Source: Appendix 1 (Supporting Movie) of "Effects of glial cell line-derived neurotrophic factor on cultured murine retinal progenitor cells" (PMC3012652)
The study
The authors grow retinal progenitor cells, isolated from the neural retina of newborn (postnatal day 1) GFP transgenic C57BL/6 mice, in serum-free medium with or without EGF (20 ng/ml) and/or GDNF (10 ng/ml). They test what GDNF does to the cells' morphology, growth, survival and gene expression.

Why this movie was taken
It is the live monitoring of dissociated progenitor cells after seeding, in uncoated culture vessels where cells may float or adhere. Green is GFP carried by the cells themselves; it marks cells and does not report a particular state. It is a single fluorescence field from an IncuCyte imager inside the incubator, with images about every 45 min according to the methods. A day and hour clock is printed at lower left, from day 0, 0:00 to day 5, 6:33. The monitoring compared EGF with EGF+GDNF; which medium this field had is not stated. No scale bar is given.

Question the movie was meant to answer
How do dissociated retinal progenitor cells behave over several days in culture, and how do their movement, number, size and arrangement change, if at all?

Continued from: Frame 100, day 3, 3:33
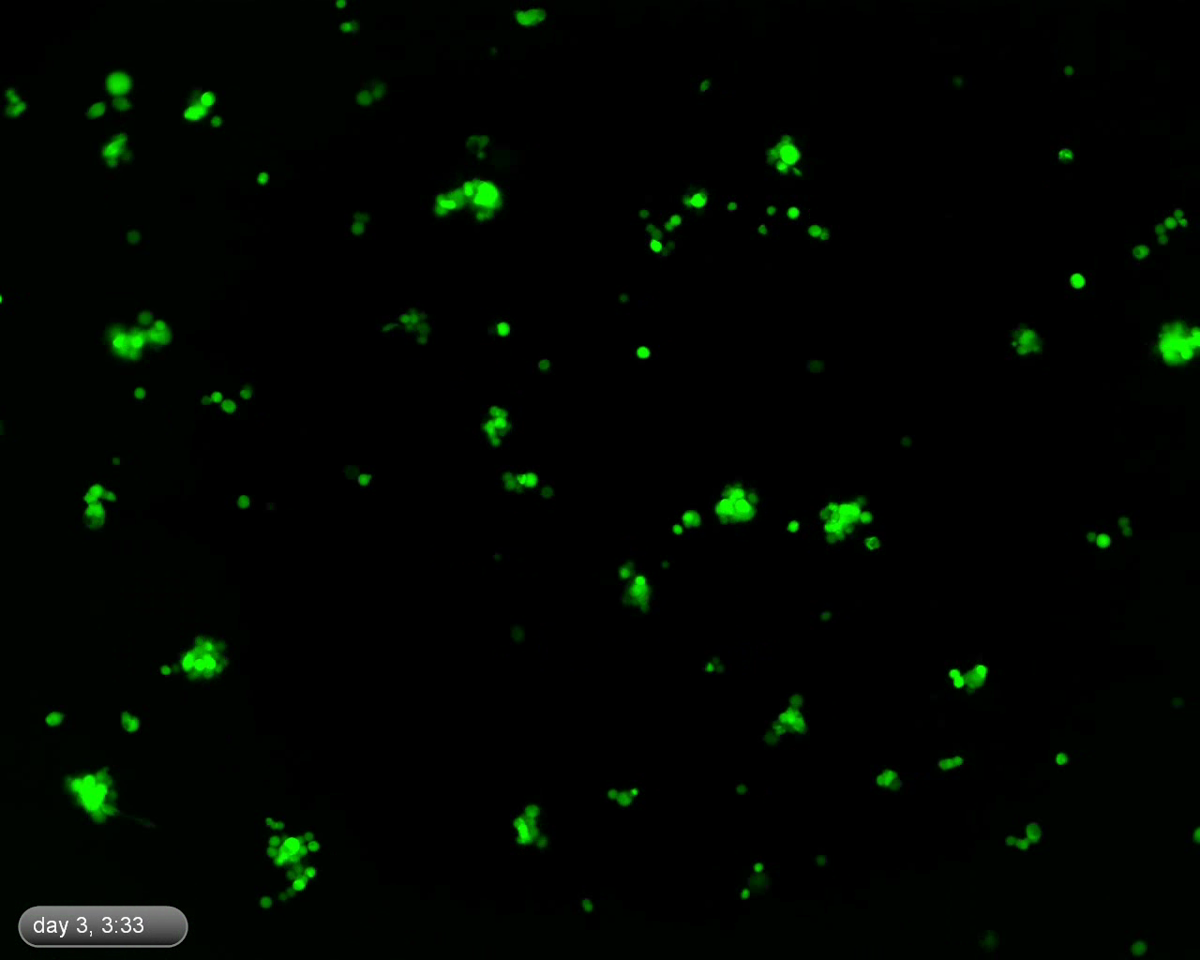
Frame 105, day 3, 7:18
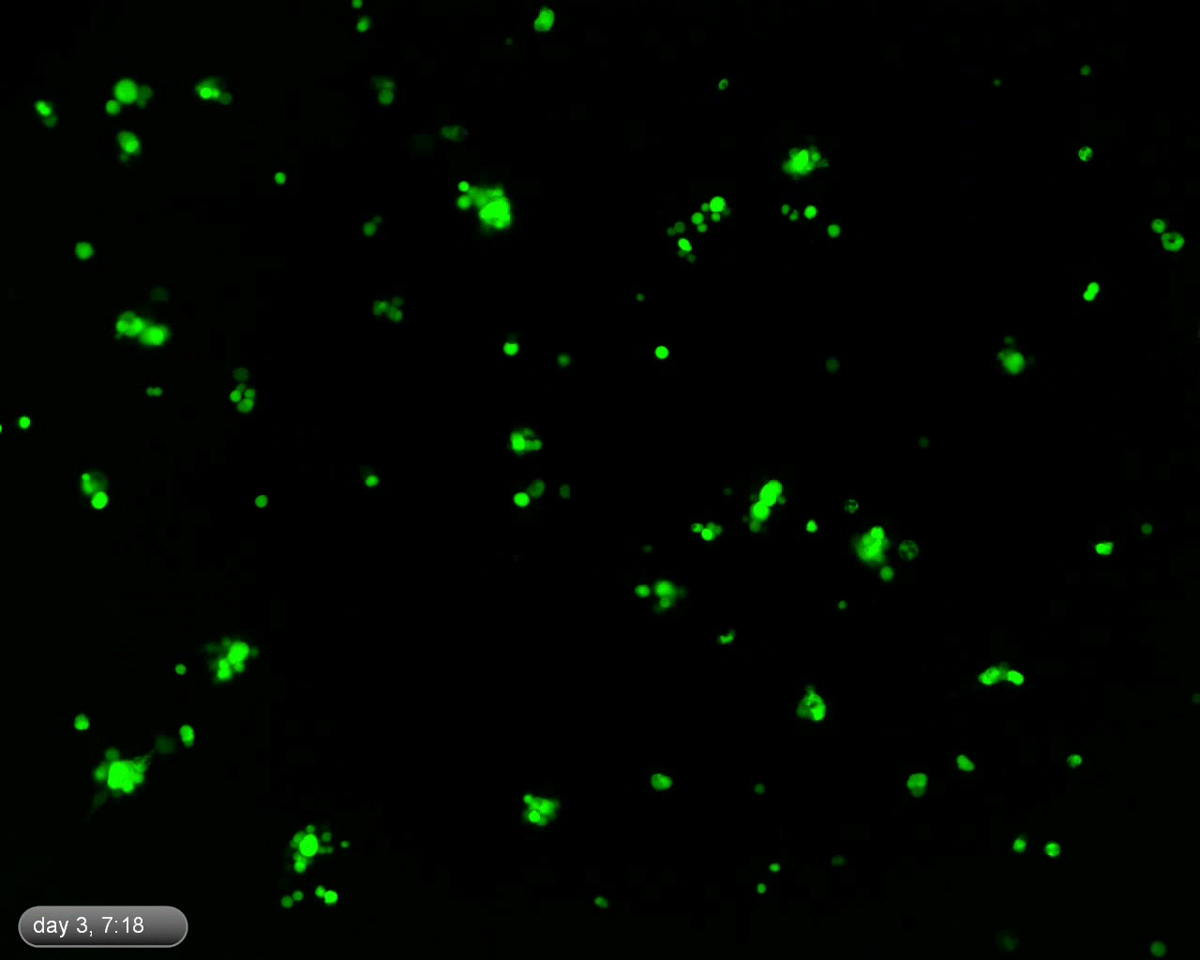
Many progenitor groups tightened again, showing that the earlier loosening was also reversible. The left mass and the grape-like group near the right edge became smoother and rounder, and several three- or four-cell groups drew together. In the upper centre, some scattered bodies gathered into a small group below the large mass, so at least some were cohesive cells rather than debris.

Joined groups are still deformable. Left of the upper centre, the fused mass stretched its smaller lobe into a tail, then drew it back by 7:18, probably because cell-cell adhesion and cortical tension outlasted crawling or substrate traction. By 5:03 the long process of the lower-left mass was gone and a dim, short spindle lay beside it, free by 5:48, so the process probably belonged to a cell that left; the mass later extended another toward a dim neighbour.

Two cells probably divided. Near the right edge, one bright cell, single and round since 23:03, became two-lobed at 7:18 with no other cell close to it. On the left, a small single cell became an equal pair at 5:03. Of two dim, hole-filled cells beside the right-of-centre mass, one has swollen since 3:33 to about half as much area again, strengthening degeneration but not yet proving death.

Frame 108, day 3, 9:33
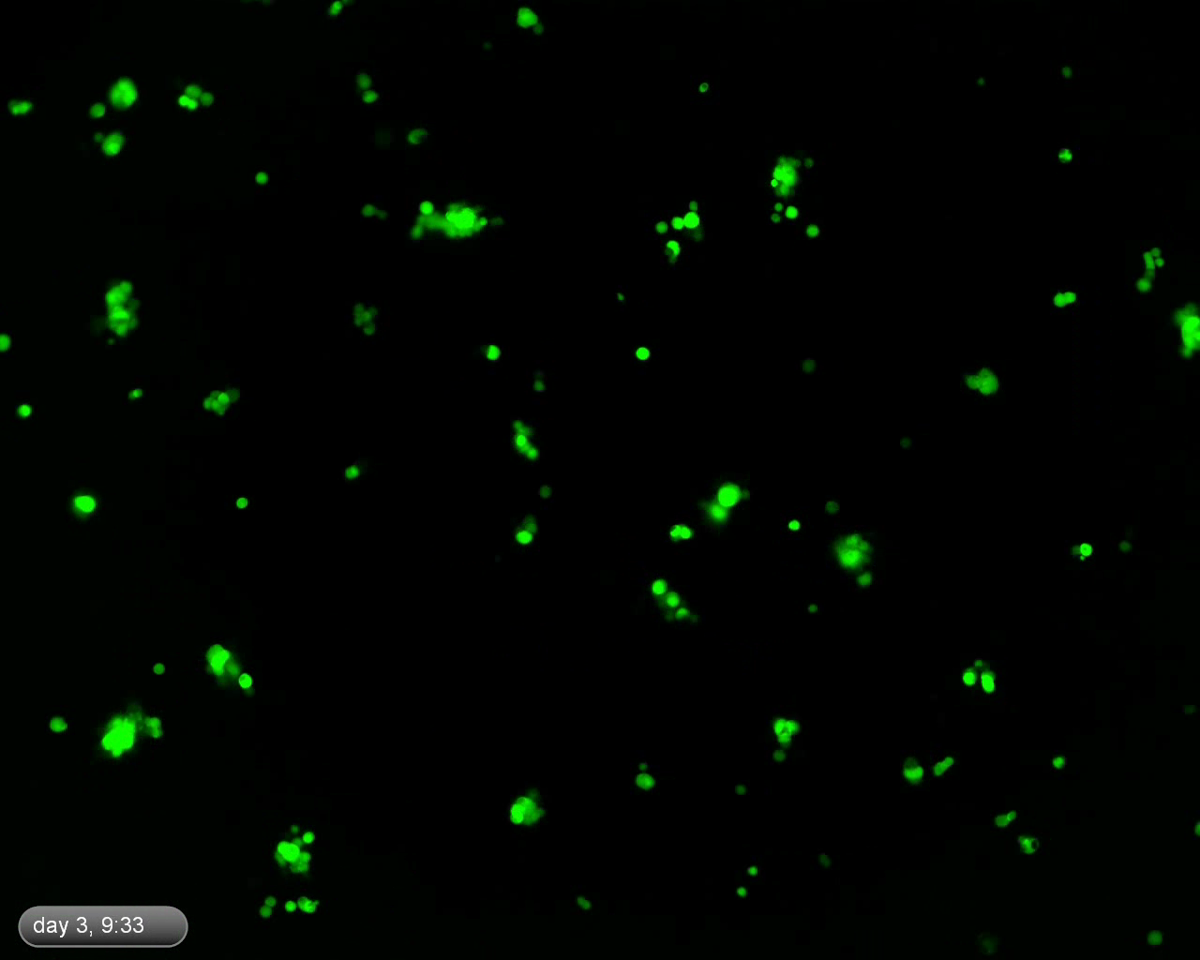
The progenitor groups keep remodelling rather than settling into stable spheres, and one extended process now appears to have led to contact. The lower-left mass moved steadily toward its neighbours as its process shortened, and by 9:33 small cells sit against it with no process left. A gripping or pulling extension, driven by actomyosin contraction, would probably do this.

Joining and loosening still coexist. A far-left pair drew into one rounded body, whereas the central group opened from a cluster into a short chain and the three-cell group at lower right spread apart. Left of the upper centre, the fused mass stretched again by 8:03 and stayed elongated, so its earlier retraction was temporary.

One of the two hole-filled cells right of centre has probably died. By 8:03 it had swollen further and paled, and by 8:48 it was gone although the mass had not reached it; swelling and lysis fit this better than absorption. The other now looks evenly dim, which may mean recovery or only that focus hides its holes. The two-lobed cell near the right edge remains paired, with a total outline about a quarter larger than the single cell had, close to what an even split into two spheres predicts, so division is probable.

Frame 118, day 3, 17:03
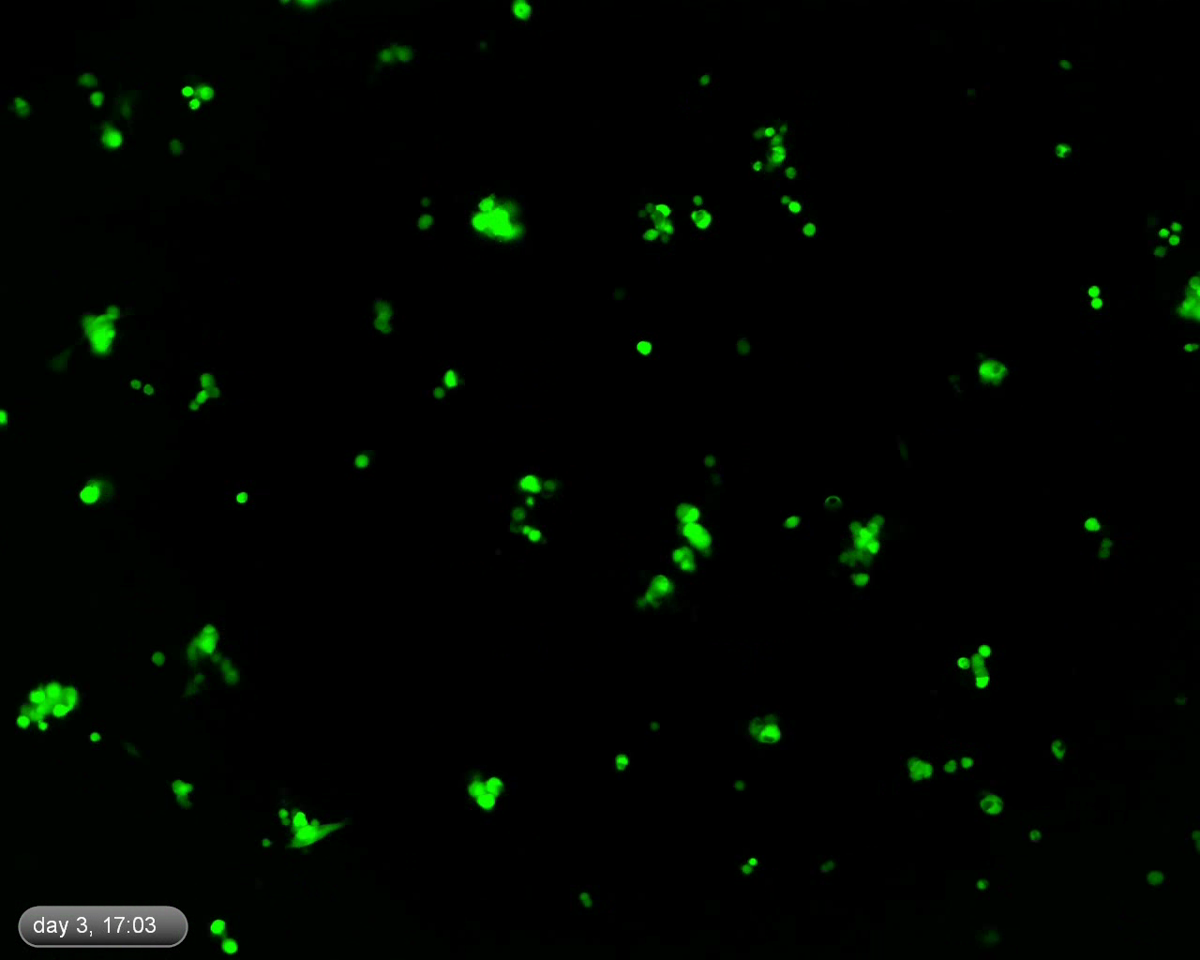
Several progenitor groups are pulling together while others open or lose cells, and some cells now appear to grip the plastic more firmly. In the centre, a neighbouring pair joined the bright mass by 15:33; by 17:03 this had elongated into a row reaching almost to the group below. Left of it, two small groups moved together by about 14:48 but remain loose.

The lower-left mass gave cells away. The bright small cells that had just come to rest against it moved to its far side, stretched away from 13:18, separated by 14:03 and travelled toward the bottom group, still trailing a thin strand toward the mass at 14:48, probably a retraction fibre. Dim spindle-shaped cells also appeared on its other side and lay between it and the left mass by 13:18, crawling like adherent cells. Contact therefore need not end in fusion. In the bottom group, one cell has become a broad, tapered spindle, probably adherent and perhaps glial-like.

Left of the upper centre, the fused mass changed the direction of its tail repeatedly before rounding by 17:03. The remaining hole-filled cell became a ring again by 11:03, so its even look was not recovery. An isolated bright cell at upper left vanished within one interval at 11:48. The right-edge cell is now two round bodies; it sometimes looked single, probably when one lay over the other.

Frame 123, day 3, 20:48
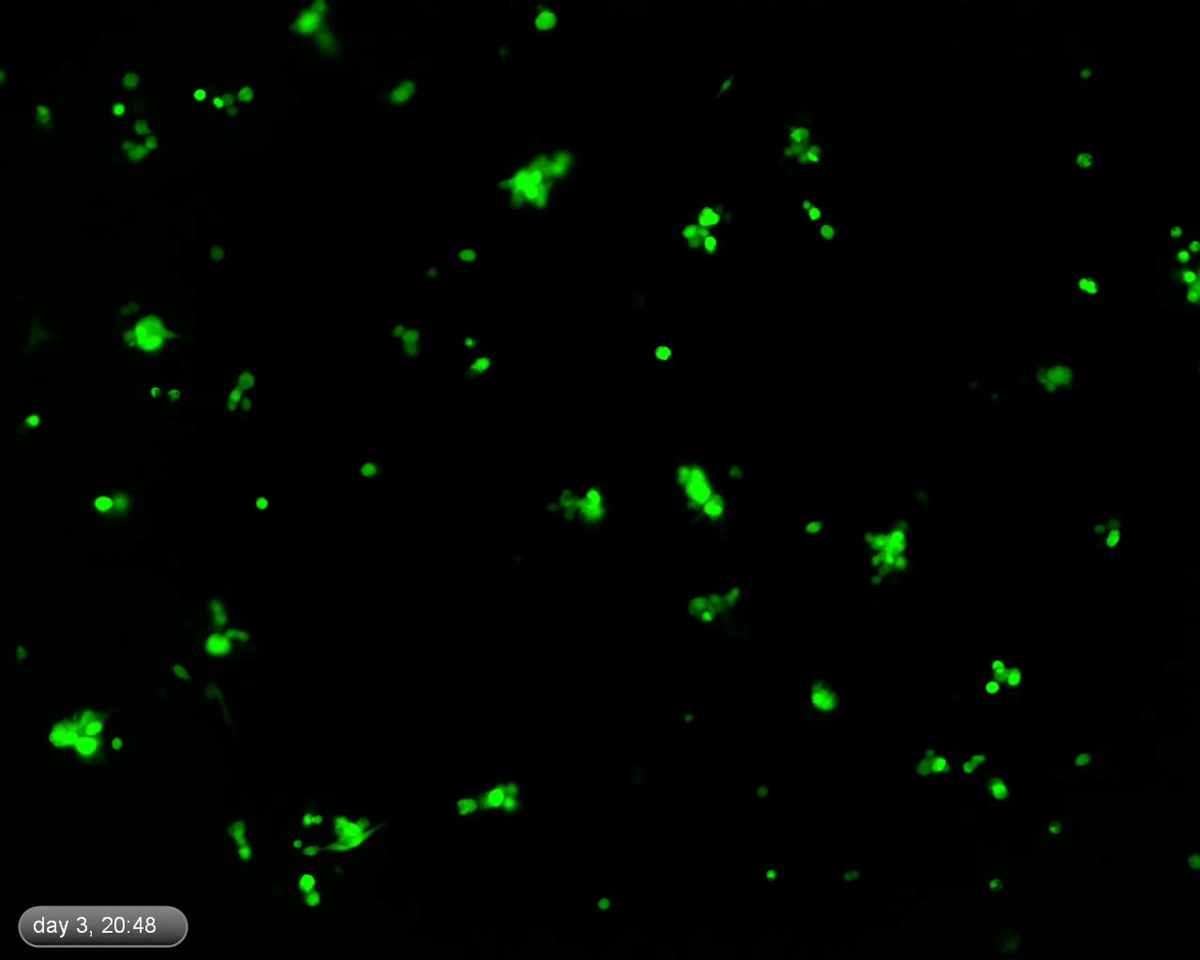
The progenitor groups keep merging locally, but each merger still has to compete with forces that pull groups apart. In the upper centre, two adjacent clusters joined by 17:48 and stayed one lobed mass. Left of centre, the two loose groups connected by 18:33, drew into a compact rod by 20:03, then kept a fringe of dim cells. A lone bright cell farther left kept its place, so these changes probably reflect local crawling and contractility rather than flow in the medium.

The central row instead drew in by 17:48 and left the group below it separate. The compact bottom-centre group opened into a short row, while the fused mass left of the upper centre stretched again, repeatedly changing direction. Adhesion probably retains these cells while their neighbours or the plastic are still pulled upon. The bottom spindle remains tapered, supporting substrate attachment.

The GFP-poor ring cell, which had held its place for hours, vanished by 17:48 while the nearby mass left its site uncovered; lysis or detachment is likelier than overlap. The right-edge pair is pressed together at 20:48 but showed two separate bodies between, which keeps division probable.

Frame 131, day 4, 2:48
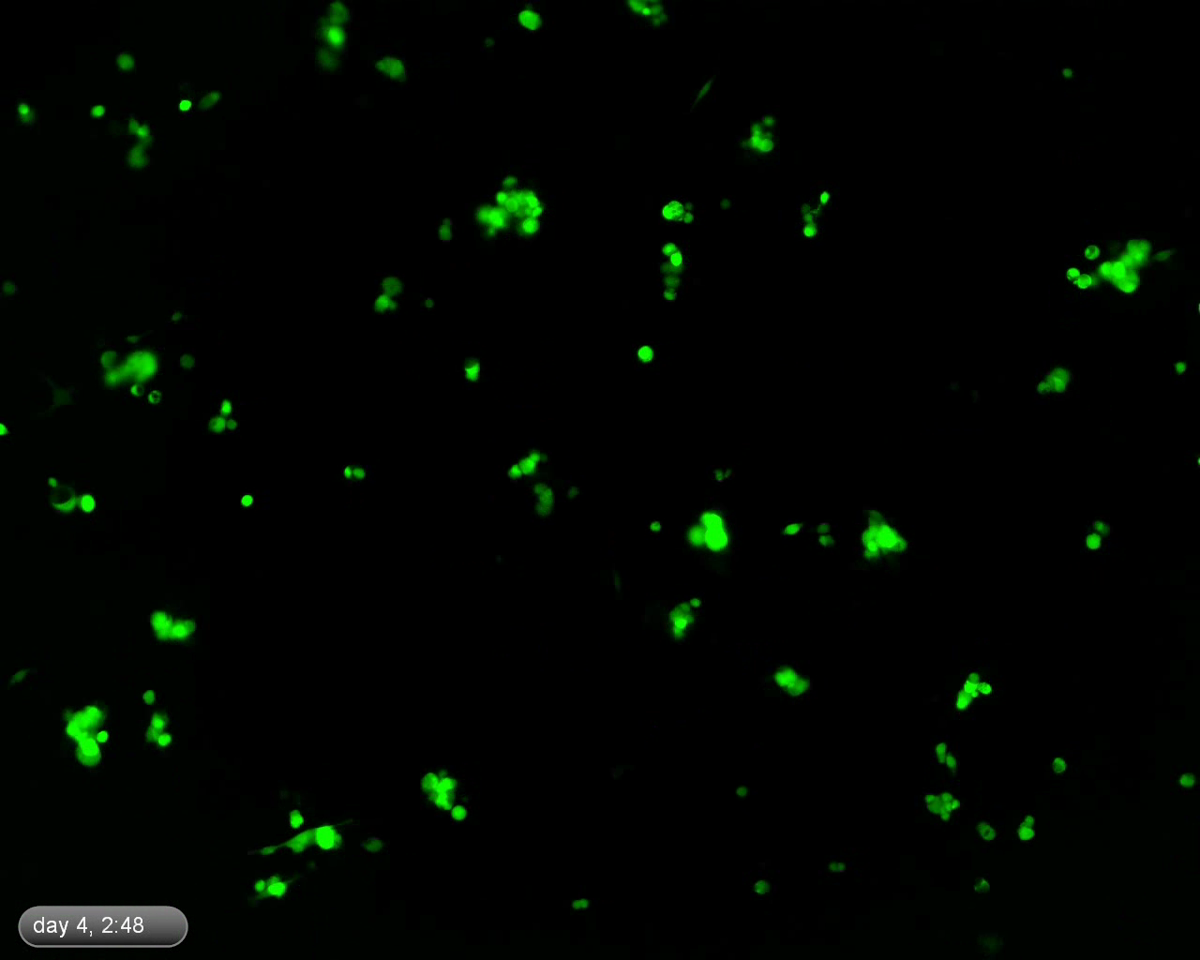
The progenitors remain cohesive only locally: contacts form, stretch and separate, with no overall sphere assembly. The upper-centre mass, joined since 17:48, parted by 21:33, re-formed by 23:48 and split again; its lower half is now a chain, so that merger was not stable. Left of centre, the dim fringe and brighter cells became two neighbouring groups by about 23:48, probably through weak adhesion plus crawling. The central mass, by contrast, stretched and rounded again without losing its bulk.

Movement is partly collective. A small chain beside the bottom group travelled to the lower-left mass over about five hours, yet has not fused with it. The bottom spindle lengthened, suggesting firm, perhaps glial-like, attachment. A dim far-left cell pressed against a bright round one has short processes around a GFP-poor interior, so blebbing or vacuolation explains it as well as attachment.

A large mass moved in from the right edge, so it is not local growth. Left of centre, a bright cell that had been single for hours became two equal round bodies at 23:03 and has stayed a pair, a possible division; a second pair formed at the bottom is less clear. Both members of the right-edge pair have GFP-poor centres from about 0:33, suggesting vacuolation, not proven death.

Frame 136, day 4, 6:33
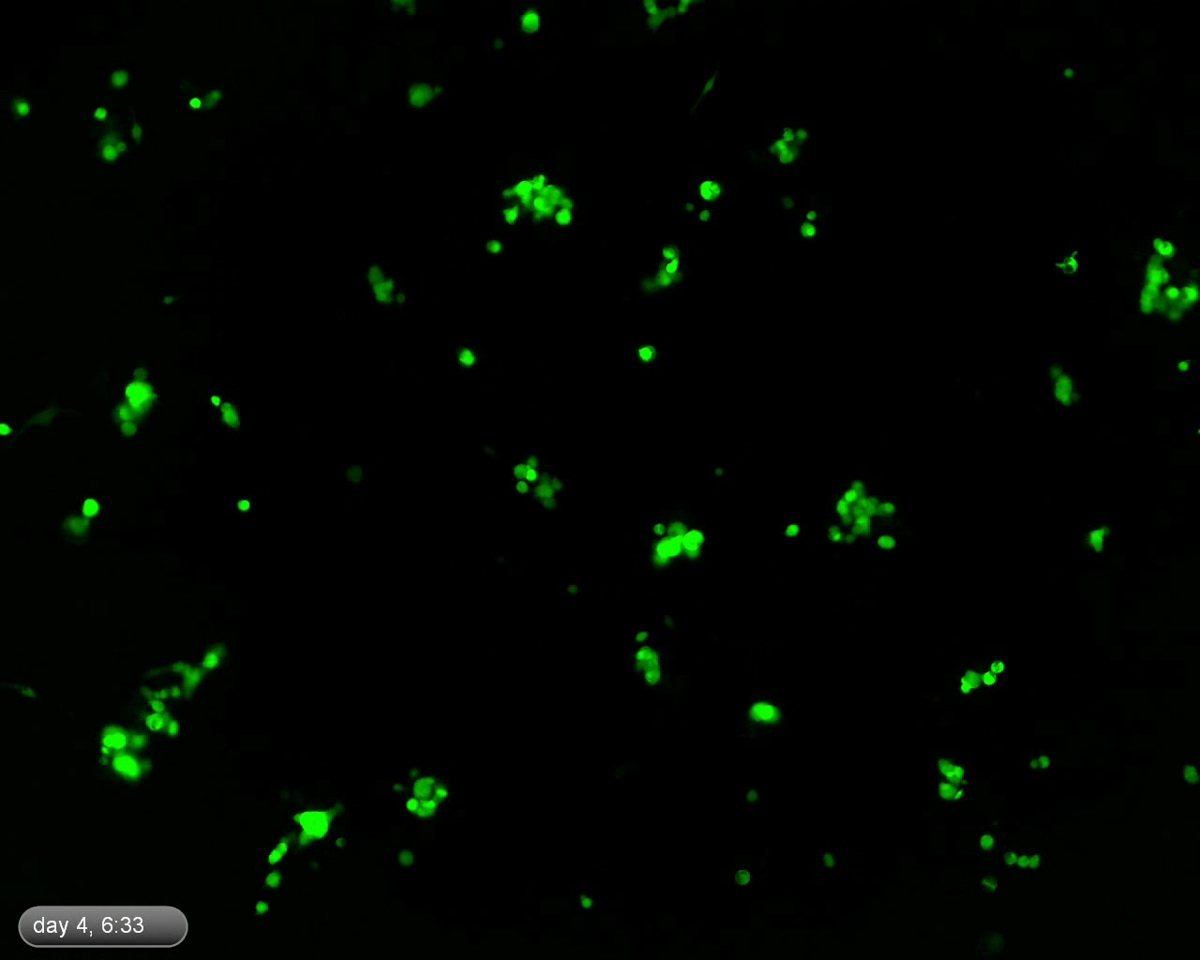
The progenitors are now joining by rearranging as chains: a group near the lower left unravelled and reached its neighbours. Compact at 2:48, it loosened by 3:33, stretched into a row by 4:18, swung toward the lower-left mass by 5:03, and now meets the small travelling chain, forming an almost continuous bridge. Such cells probably stay linked by cadherins while those at the ends crawl and pull.

Elsewhere, two groups in the centre combined, while the right-of-centre mass opened into a grape-like cluster. The bottom spindle drew in and its companion group spread into a file of cells, so even this attachment is dynamic. The far-left cell with short processes stays beside its bright neighbour and still has a GFP-poor interior, while a separate dim, two-ended spindle lies farther down that edge.

The two possible divisions weaken. The bottom pair looks single again. The left-of-centre pair became one round body by 5:03, then lost more than half of its remaining GFP brightness between 5:48 and 6:33 while keeping its place. GFP leakage through a failed membrane is likelier than drift out of focus, because the pale body has not spread, so the earlier split could have been an abortive division or the start of cell death.

